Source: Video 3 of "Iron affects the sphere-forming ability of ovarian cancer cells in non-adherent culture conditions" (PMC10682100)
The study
The authors grow two human ovarian cancer cell lines, HEY and PEO1, attached (2D) or as floating spheroids (3D), with or without extra iron (100 µM Fe3+, given as ferlixit), and compare iron handling, survival and spheroid behaviour.

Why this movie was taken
It belongs to the invasion assay. Spheroids formed in non-adherent culture were placed in a round-bottom 96-well plate, spun to the centre, embedded in Matrigel and covered with medium. The text gives Movies 3–4 to PEO1; by file order this is probably PEO1 without added iron, but the file has no label, so the treatment is unsure. Single panel, greyscale, apparently transmitted light; no fluorescent marker is described. Scale bar 100 µm. The assay was followed for 72 h, but the frame interval is not given. The printed clock runs only from 0 to 2.442 s, which does not fit an assay lasting days and is probably not real time.

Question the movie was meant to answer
Do the spheroids change in size, shape or outline in Matrigel over time, and do cells move out into the gel?

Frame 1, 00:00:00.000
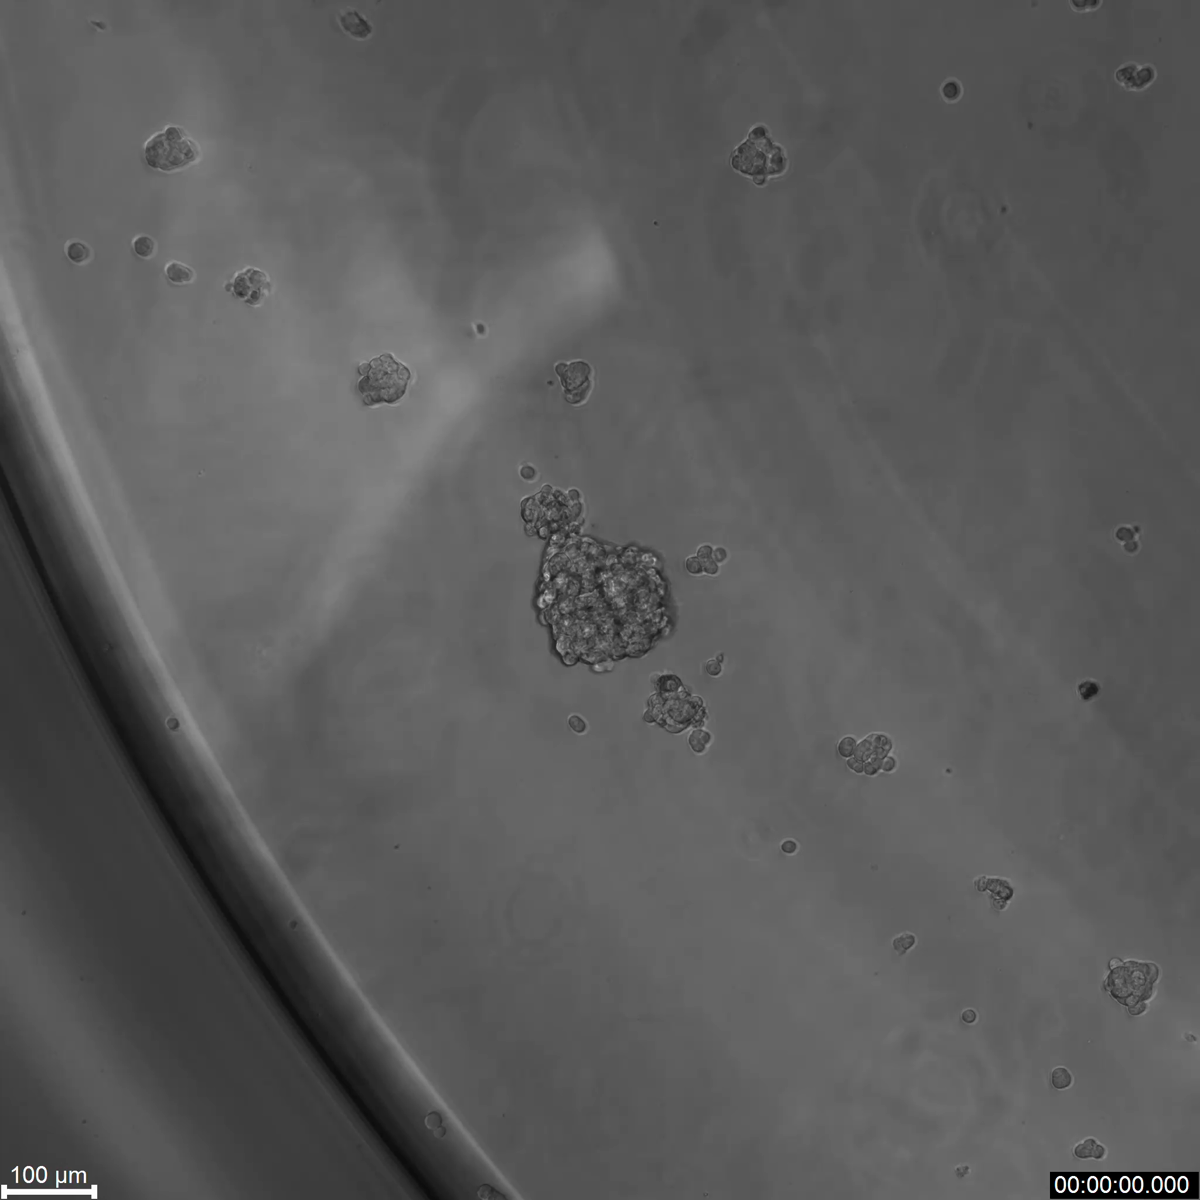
Ovarian cancer cells shed into the peritoneal fluid survive without an anchor by holding on to one another, usually through cadherins, and these floating spheroids can seed new tumours when they meet matrix. The assay recreates that meeting: spheroids, probably PEO1, sit in Matrigel, a laminin- and collagen IV-rich basement-membrane gel that cells can bind through integrins. Cells may then divide, tighten their contacts, or crawl and digest their way outward. Extra iron could push either way, feeding DNA synthesis and respiration or driving oxidative damage, but this file's treatment is uncertain.

At the start, the cells are aggregated and not invading. The largest spheroid, about 140 µm across, is dense enough to scatter light, yet individual rounded cells still bulge from its rim, so its surface is cohesive but not smoothly sealed. A smaller cluster touches it and may be fusing or merely resting against it. Around them lie clusters of a few to a few dozen cells and round single cells, probably left over from incomplete aggregation. No cell sends protrusions or strands into the gel. These scattered neighbours matter later: a cell lying near the spheroid need not have migrated out of it. One small, dark, compact body may be a dead cell.

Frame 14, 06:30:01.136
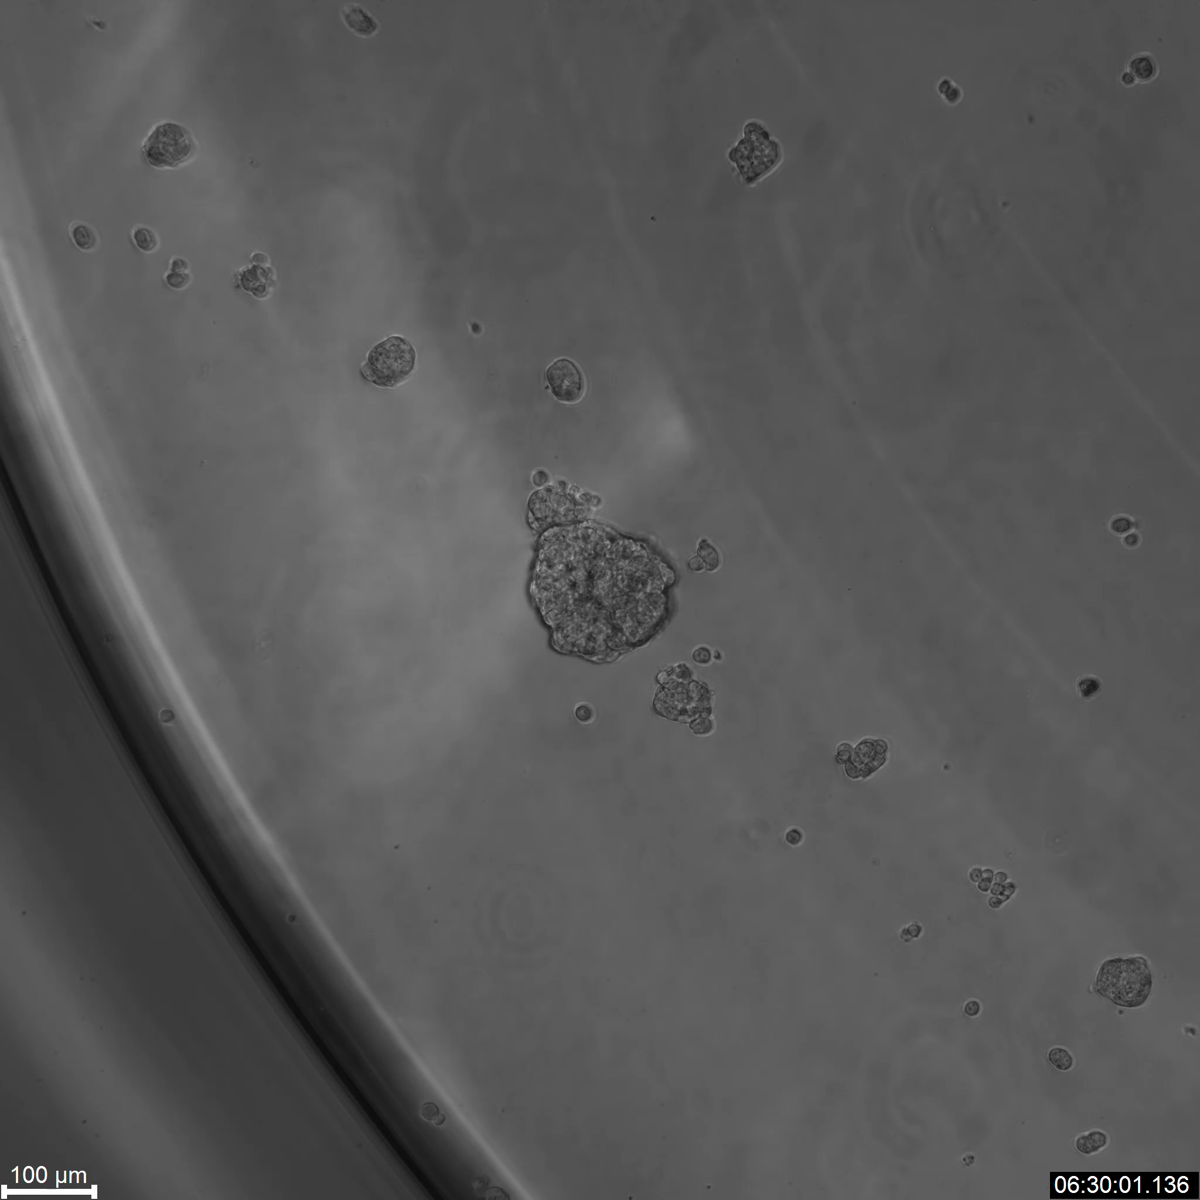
The aggregates are sealing their surfaces rather than invading. Over 6.5 h (the clock steps in half-hours, so it is real time, contrary to the background), rim cells of the large spheroid flatten into a more continuous outline and their borders blur. Strengthening cadherin contacts, with actomyosin tension pulling cells together, probably drive this; integrin binding to laminin may help rim cells spread. The spheroid does not shrink: it widens to about 155 µm, so smoothing comes with spreading, some settling or modest growth, which one plane cannot separate.

Several small clusters round up sooner, one within about an hour, perhaps because fewer cells need rearranging. Others stay knobbly, and one now shows its cells as separate beads, so cohesion varies. The attached satellite smooths where it meets the spheroid but remains distinct, so fusion is incomplete. One isolated cell becomes a doublet, probably by division. The compact dark body stays unchanged, supporting a dead cell. No strands enter the gel.

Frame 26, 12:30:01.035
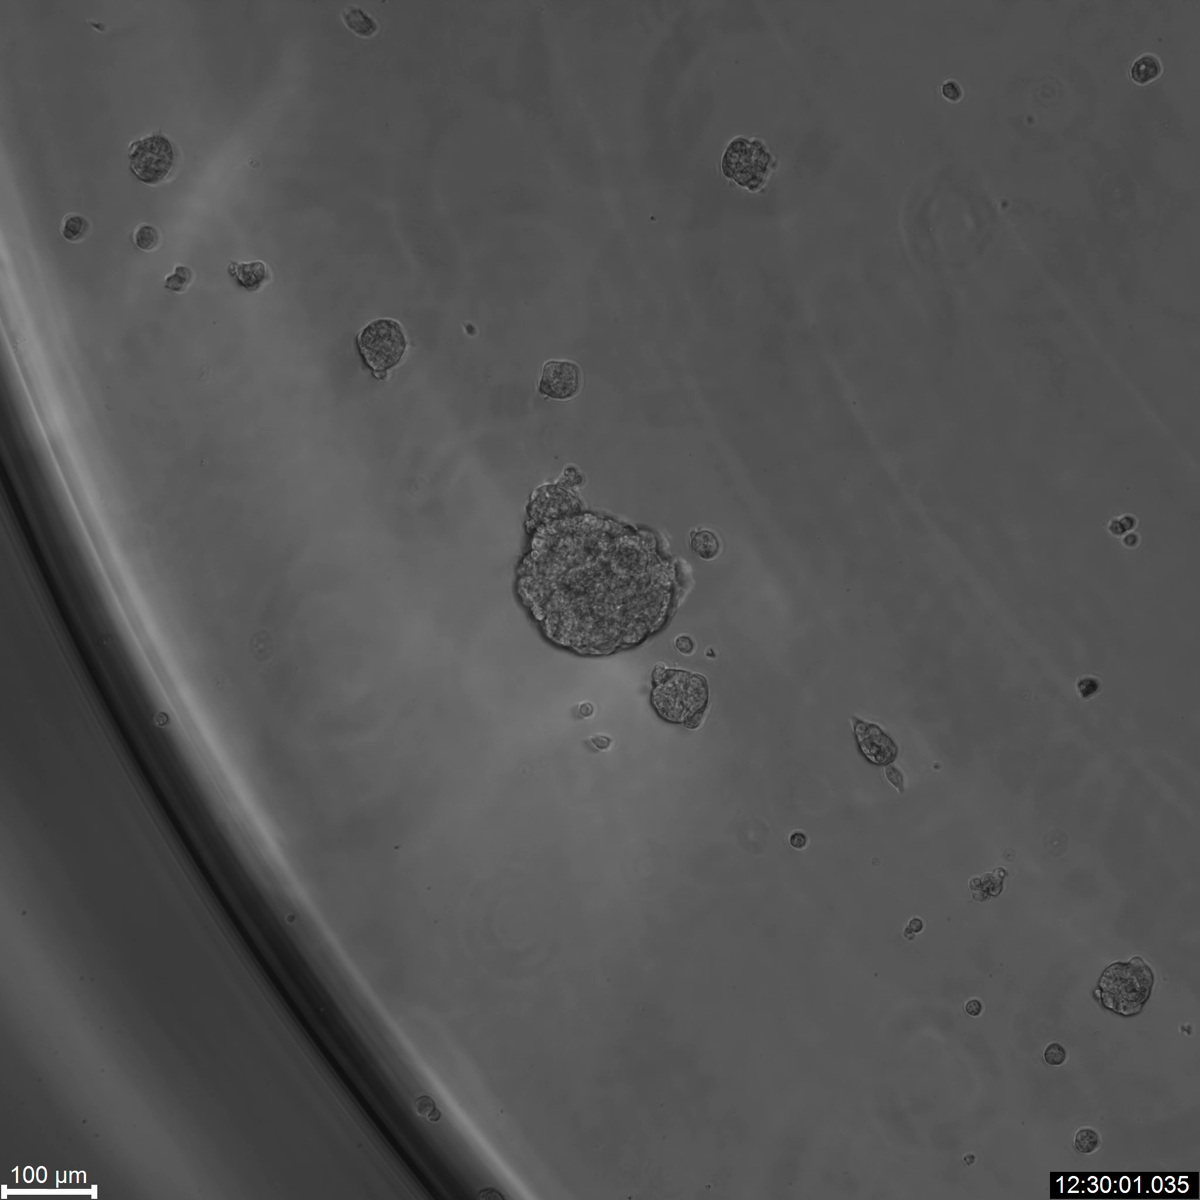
The first invasive behaviour appears, but in a small cluster rather than the large spheroid. A knobbly group of a few cells first compacts, then from about 10:30 stretches into a spindle with a pointed tip at one end and a tapered cell trailing at the other. Cells there have polarised, probably by actin-driven protrusion gripping laminin through integrins; whether they also digest matrix cannot be seen.

Below the large spheroid, one isolated cell becomes two by 10:30, probably by division, and one of the pair elongates and moves some 35 µm off. It did not come from the spheroid.

Elsewhere compaction dominates: the beaded cluster and the one beside the spheroid lose their cell borders, and several doublets round into single bodies. The large spheroid widens to about 175 µm, with a scalloped rim and a thin, flattened edge on one side, perhaps a spreading cell. Its satellite still has not merged.

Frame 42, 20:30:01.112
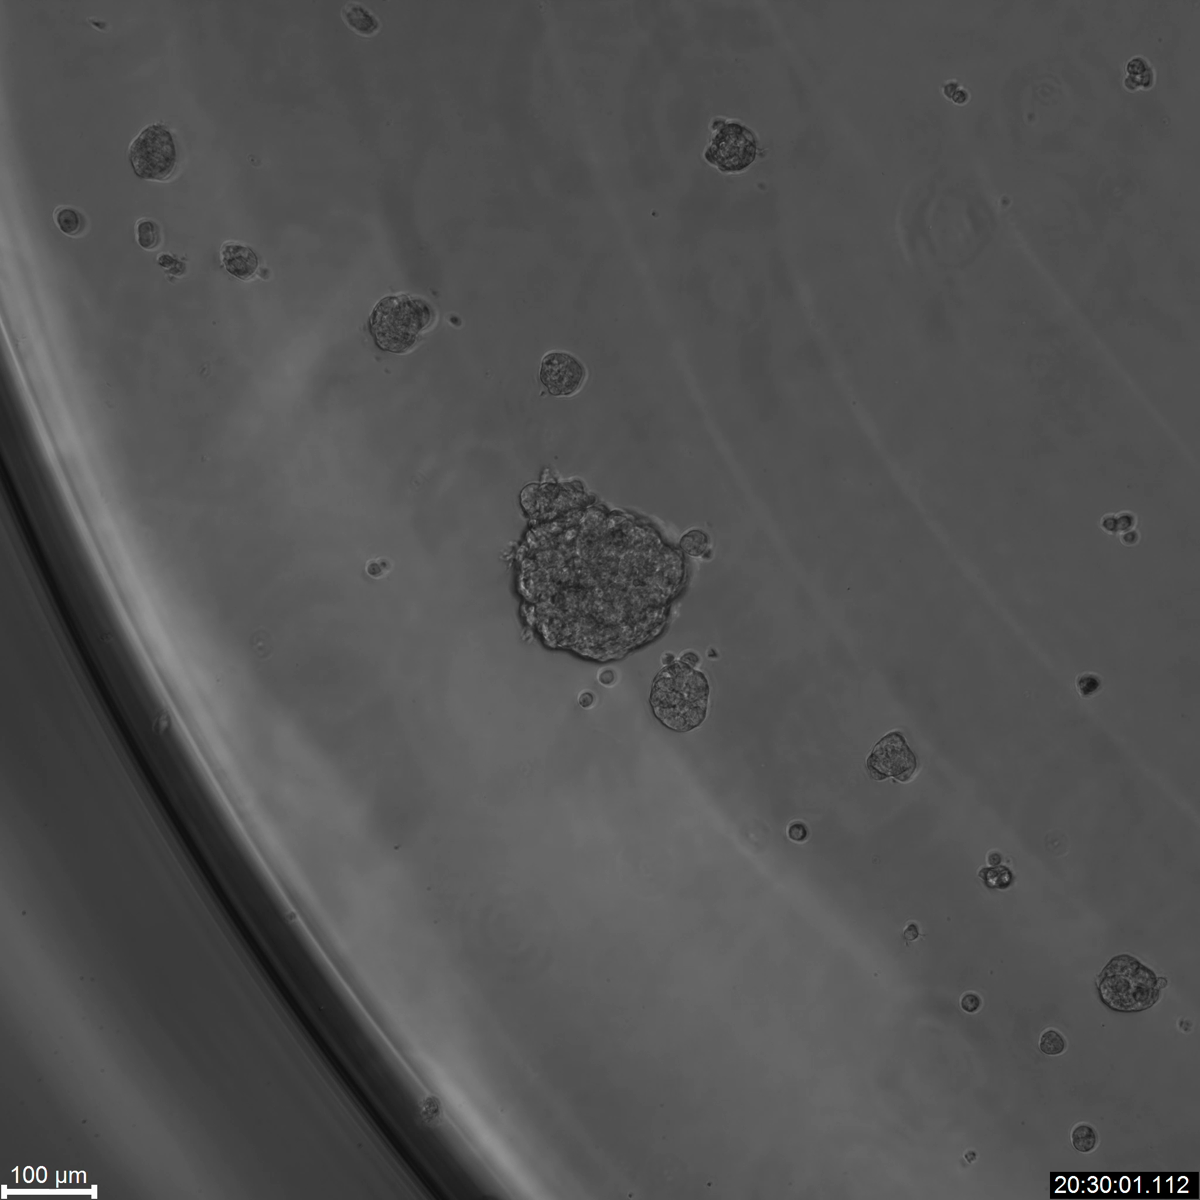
One cell seems to leave the large spheroid, while most other movement brings cells together. The gel beside its wall-facing rim is empty at 14:30; at 15:00 a small two-part cell touches the rim, and by 17:00 it has travelled about 120 µm outward, then rounds up and stays there with one small bead. It is probably the first emigrant. Its compact shape and speed, up to about 90 µm per hour, suggest rounded single-cell migration rather than a matrix-cutting strand, although it could have emerged from above or below the spheroid.

Elsewhere cohesion wins. The spindle-shaped cluster pulls in its ends from 14:00 and is a compact, three-lobed group by 20:30, so its protrusions were transient probing: cell-cell adhesion and contractility probably outweighed its grip on the matrix. The motile cell below the spheroid stretches at 15:00, rounds up by 16:30 and ends about 65 µm closer to the rim by 17:30. Attraction or chance could explain this.

The satellite flattens against the spheroid and a neighbouring cell comes to touch it, so its widening to about 180 µm need not be proliferation alone. Small blebs and fine projections also roughen the rim from about 18:00.

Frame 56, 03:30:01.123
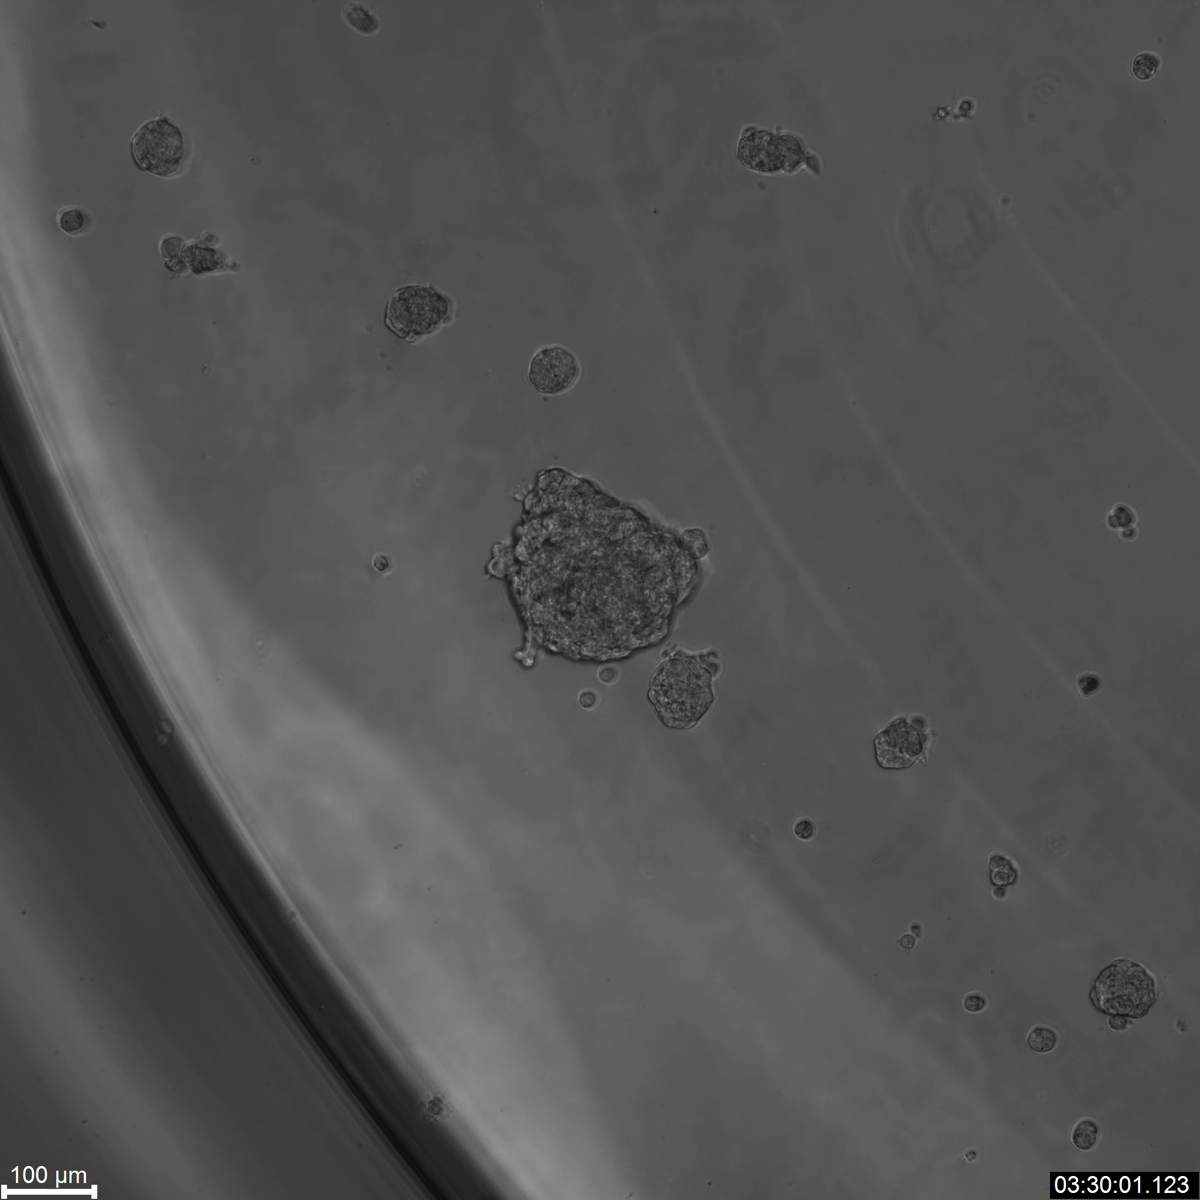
The satellite has now largely fused: by 27.5 h (the clock has passed midnight) the old border is lost and the large spheroid has one teardrop outline, so some of its enlargement comes from capture. Cadherin contacts presumably spread across the junction while contractility evens the surface.

The rim facing the well wall does the opposite. A spiky nub there lengthens into a beaded stalk of 35–40 µm, and another lobed bud grows above it. Both stay attached. They may be early collective outgrowth, or cells blebbing or being extruded; nuclei and viability are not visible.

Small clusters also move. One loosens from about 22:30 and travels some 40 µm toward its neighbours, while a round neighbour comes about 30 µm to meet it; by 26.5 h they form one irregular mass. The approach is mutual, so adhesion on contact and traction by both sides probably contribute. Another cluster extends a pointed tip from about midnight and shifts some 35 µm in that direction, suggesting traction on matrix. The former spindle cluster now bears fine spikes, so its probing has resumed. The two cells below the spheroid stay put, so proximity alone does not ensure capture.

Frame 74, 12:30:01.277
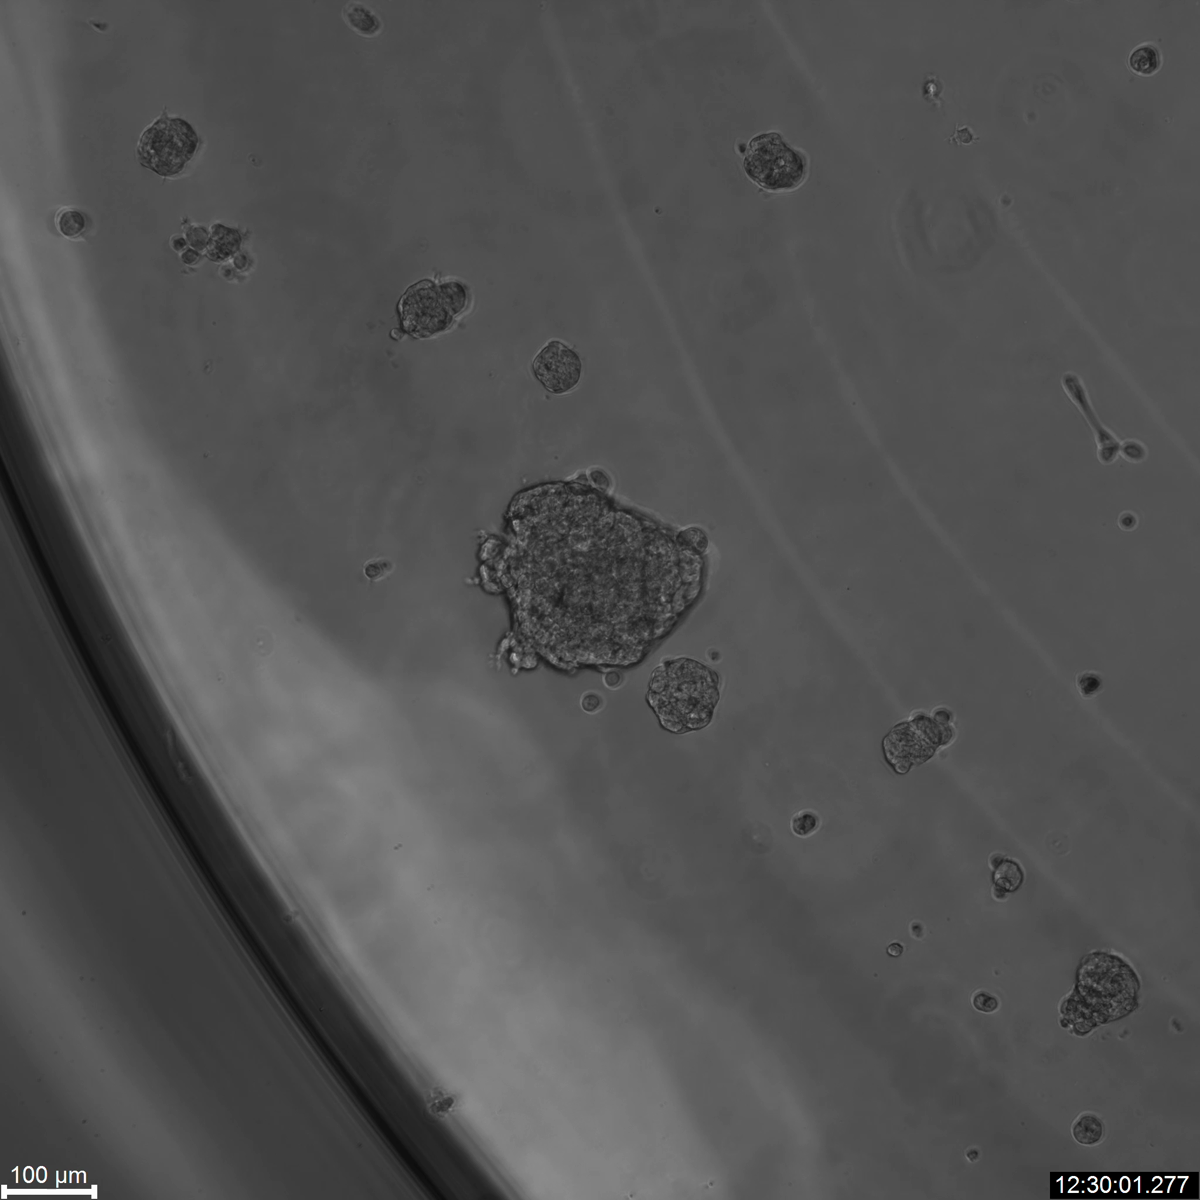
Collective migration is now clearer, but again in a small group rather than the large spheroid. A three-lobed group far from it stays compact until about 08:00, then stretches rapidly into a chain; by 12:30 one cell spans much of a roughly 95 µm spindle, with two cells at its rear and a round cell left at the starting point. Actin-driven protrusion and integrin traction probably overcame adhesion to that last cell.

Elsewhere cohesion wins. Near the lower edge of the field, a rounded cell or small group reaches a larger cluster around 10:00, while that cluster also bulges toward it, and both join as one lobed mass. Another cluster withdraws its pointed tip and becomes compact.

The large spheroid loses its teardrop apex and broadens to about 205 µm, by growth, rearrangement or spreading. Its beaded stalk shortens into a clump with small blebs, and the upper bud enlarges, so neither has become an invasive strand. This weakens the outgrowth reading for the stalk and favours blebbing or extrusion, though death is unproven.

